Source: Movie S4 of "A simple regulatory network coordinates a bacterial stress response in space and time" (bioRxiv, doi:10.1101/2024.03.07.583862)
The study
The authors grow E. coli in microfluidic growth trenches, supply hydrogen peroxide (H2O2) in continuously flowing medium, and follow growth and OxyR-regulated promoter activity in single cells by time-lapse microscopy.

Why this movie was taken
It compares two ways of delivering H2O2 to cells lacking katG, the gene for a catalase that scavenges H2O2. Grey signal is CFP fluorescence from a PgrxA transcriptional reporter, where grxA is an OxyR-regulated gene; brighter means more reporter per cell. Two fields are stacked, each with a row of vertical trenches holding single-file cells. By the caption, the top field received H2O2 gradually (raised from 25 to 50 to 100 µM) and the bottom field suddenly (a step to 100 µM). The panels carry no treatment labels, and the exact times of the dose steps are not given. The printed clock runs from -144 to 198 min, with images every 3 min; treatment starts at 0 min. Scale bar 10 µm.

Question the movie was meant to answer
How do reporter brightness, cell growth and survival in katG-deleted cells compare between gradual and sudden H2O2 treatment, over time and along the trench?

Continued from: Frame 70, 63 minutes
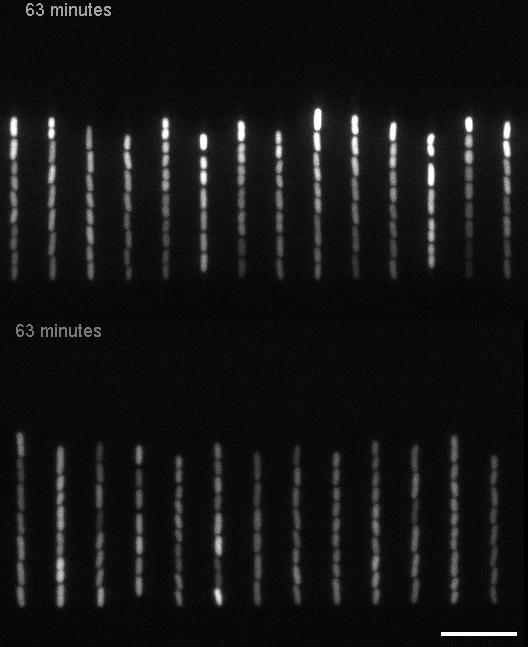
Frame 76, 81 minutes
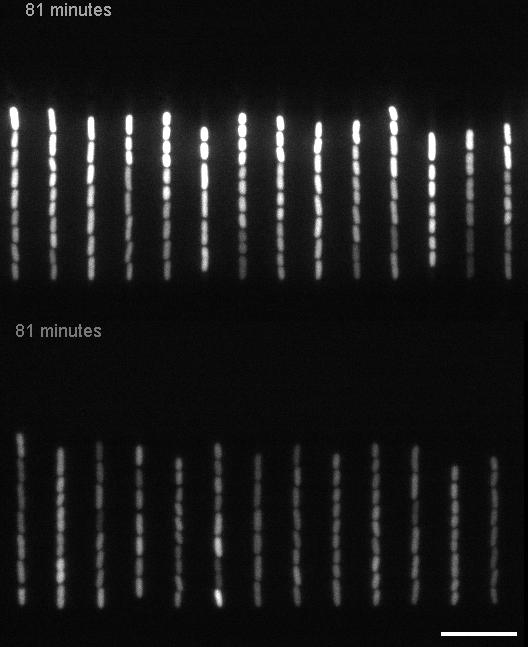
The upper population raises its OxyR response sharply and at all depths, while growing at a somewhat reduced pace. Deep cells brighten by nearly two-thirds in 18 minutes, as in the third and ninth files, and mouth cells by about 40%. A rise shared across trenches and depths is probably a further dose step rather than slow CFP build-up. Growth stays near 3–3.4% per three minutes until 72 min, then recovers to about 3.5–4%. The first file, after losing its tip by 66 min, lengthens by about 18% in 15 minutes, doubling in roughly 60–65 minutes against about 50 before treatment. Adaptation thus limits the cost but does not remove it. Ordinary shedding continues: the fourth file's end cell tilts at 75 min and is gone by 78.

The seventh and thirteenth files keep dim closed-end cells, so shielding apparently persists there. The brightest cells look saturated, so the mouth-end rise may be underestimated.

Lower cells show no measurable growth, and their CFP stays flat or dims slightly, consistent with stalled synthesis. The twelfth file loses about 4 µm by 72 min without regrowing, probably flow removing protruding cells; the others stay intact, viability unknown.

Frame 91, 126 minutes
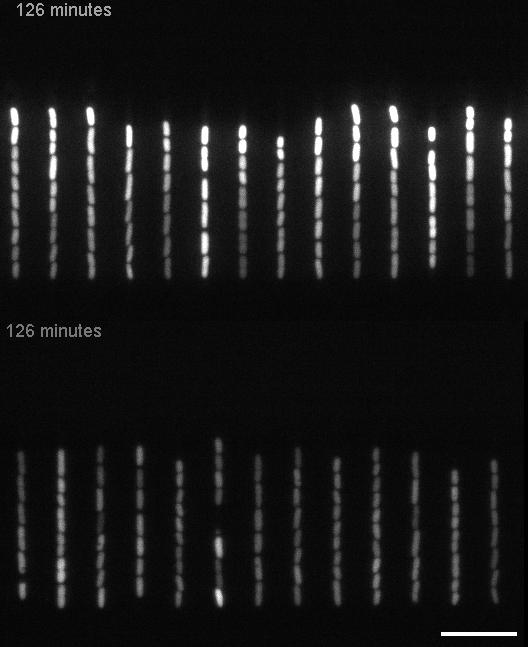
The upper population passes its strongest OxyR response and returns close to its pretreatment growth. Deep and middle cells peak near 84–90 min and lose about a sixth to a fifth of their CFP by 126, while growth returns to about 4% per three minutes. The fifth file's bright mouth group is swept out between 96 and 120 min, and the dimmer cells behind regrow by about 9% in six minutes. Induced scavengers, such as AhpCF, probably bring OxyR output down so that growth dilutes CFP; the bright mouth zones that remain argue against peroxide having been withdrawn.

The sixth file's deep cells instead go on brightening, even after reaching the closed end by about 111 min, while the shorter eighth is dim deep down. Fewer shielding cells therefore cannot fully explain the sixth's brightness, contrary to my earlier reading.

The lower sixth file gives the first likely death: between 81 and 84 min a cell trapped between neighbours loses nearly all its CFP, its outward neighbours shift about 1 µm toward the mouth and only a faint remnant stays, probably after lysis. In the same interval the first file loses its tip and the rest is dragged outward, opening a gap above its deepest cell. A brief flow disturbance could have contributed to both. Other undisturbed files shorten by up to about 5%, perhaps as cells lose turgor, and none resumes growth.

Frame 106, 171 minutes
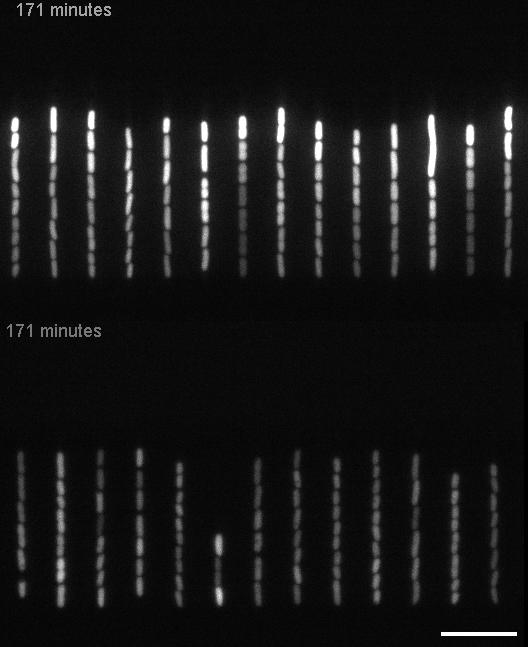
Upper cells keep growing under peroxide, but one has apparently stopped dividing. In the twelfth file, a cell lengthens from about 5 to 8 µm between 141 and 171 min, growing as fast as before treatment, and reaches the mouth when the cell ahead is lost. It is the first clear filament here, probably from SOS-induced division arrest after DNA damage; H2O2 has been seen to induce both an SOS reporter and filaments in similar trenches (PMC9827559). Saturated PgrxA-CFP could still hide a septum.

Deep cells in the sixth and twelfth files now dim as they grow, so the sixth's brightness reflected delayed relaxation of OxyR, not a fixed difference. One to three bright cells remain at most mouths, consistent with peroxide still present and consumed there.

In the lower sixth file, the cells outward of the likely dead one leave in two steps: the tip goes between 132 and 135 min as the rest shift toward the mouth, and the remaining three vanish between 147 and 150, probably swept out by flow after losing contact with the cells below. Those three deeper cells stay put and dim slightly. Other lower files shorten by another 1–3%, and none regrows after nearly three hours, making death or deep arrest likely.

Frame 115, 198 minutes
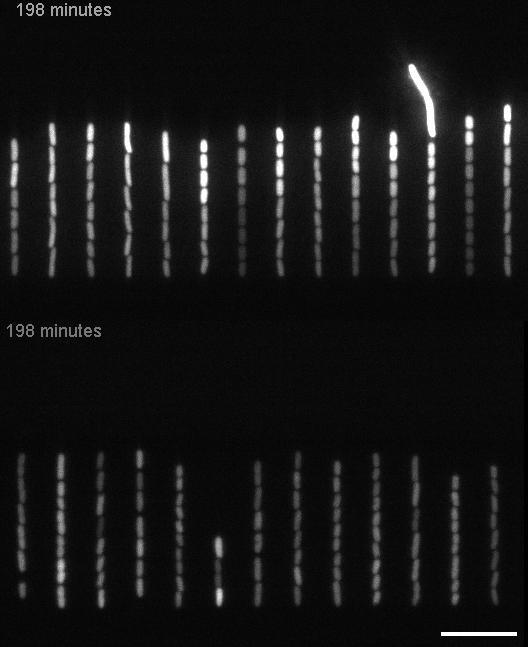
Gradually treated cells are still growing, dividing and shedding at the end, while suddenly treated ones show no recovery. The upper twelfth file's filament lengthens from 8 to nearly 10 µm by 186 min. Flow then pulls it partly out and bends it, opening a gap beneath. Its smooth bend supports one undivided cell, though saturated PgrxA-CFP could still hide a septum. It then lodges at the mouth with little further lengthening, perhaps because it has left its neighbours' protection, while the cells behind grow outward and stay short. Division arrest is thus an individual fate here.

Dim cells in the fourth, tenth and eleventh files brighten as they near the mouth, supporting continued peroxide exposure there; the seventh's mouth is dimmer after losing bright cells.

Lower files stay put, retain CFP and shorten by 1–2% at most, and the sixth's three survivors of washout do not regrow. Adaptation thus preserves growth, whereas sudden dosing causes lasting arrest; without peroxide removal or a viability test, death remains unproven.

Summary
E. coli take up H2O2 readily. OxyR senses it and switches on defence genes, reported here by PgrxA-CFP. Without KatG, these cells probably depend mainly on AhpCF, which is easily saturated. Before 0 min both populations grow with low CFP, doubling in about 50 minutes, while flow removes cells pushed out of the trench mouths.

After treatment starts, lower (suddenly dosed) cells drop to about a quarter of their growth rate within 3 min and a tenth by 9 min. CFP begins to rise only at about 6 min, so arrest precedes the response. They still make CFP until about 45 min, then stop, probably because damage limits metabolism and protein synthesis. Their files stay nearly frozen, shrinking slightly, to 198 min.

Upper (gradually dosed) cells dip in growth at about 6 min, recover by 15, and induce CFP while growing. Mouth cells respond most, probably consuming peroxide and sheltering deeper ones. CFP rises in successive bouts shared across trenches (from 6, about 40 and about 60 min), probably marking the dose steps. Growth slows by about a quarter at 54–72 min, then recovers while deep-cell CFP peaks at 84–90 min and relaxes, which fits successful scavenging. Mouth cells stay bright to the end.

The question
Partly answered. Growth differs clearly: gradually treated cells keep growing and shedding, with two temporary slowdowns, whereas suddenly treated cells arrest within minutes and show no regrowth by 198 min. Brightness also differs, but not at first: whole-file averages are about equal until 30 min, and the upper field reaches about twice the lower by 84. Along the trench the patterns are opposite. Upper mouth cells are typically two to three times as bright as closed-end cells from 24 min onward. Nearly all lower files are instead somewhat brighter at the closed end, by about a quarter to a third. Survival is unresolved: one lower cell probably dies at 81–84 min, but most keep their CFP and shape, and peroxide is never removed. In other work, 100 µM stopped growth of ΔkatG cells and killed them rapidly, and wild-type cells primed with 25 µM grew through 100 µM (PMC9827559). Unlabelled panels, unknown step times, signal saturation and initially brighter upper cells limit the comparison, as does having one field per treatment.

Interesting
1. Arrested lower cells still make CFP for about 45 min, most near the closed end, and bright and dim neighbours keep their pattern to 198 min, as in the second file. Expression capacity may fail sooner in more exposed cells. The pattern is clear, the cause uncertain. Test with a constitutive or inducible second reporter, then peroxide washout with a membrane-integrity dye.

2. Upper cells overshoot and relax at different rates: the sixth file's deep cells keep brightening to about 126 min, dimming by 171, although the shorter eighth is already dim there. Inherited damage or scavenger levels may matter besides shielding. Moderately sure. Test by tracking lineages with tagged AhpC and a peroxide sensor, at different cell numbers per trench.

3. One cell in the upper twelfth file filaments (141–186 min) while cells behind stay short. DNA damage may have blocked its division even though it was growing. Filamentation is likely, SOS a guess. Test with an SOS reporter, a membrane stain to exclude hidden septa, and sulA deletion.

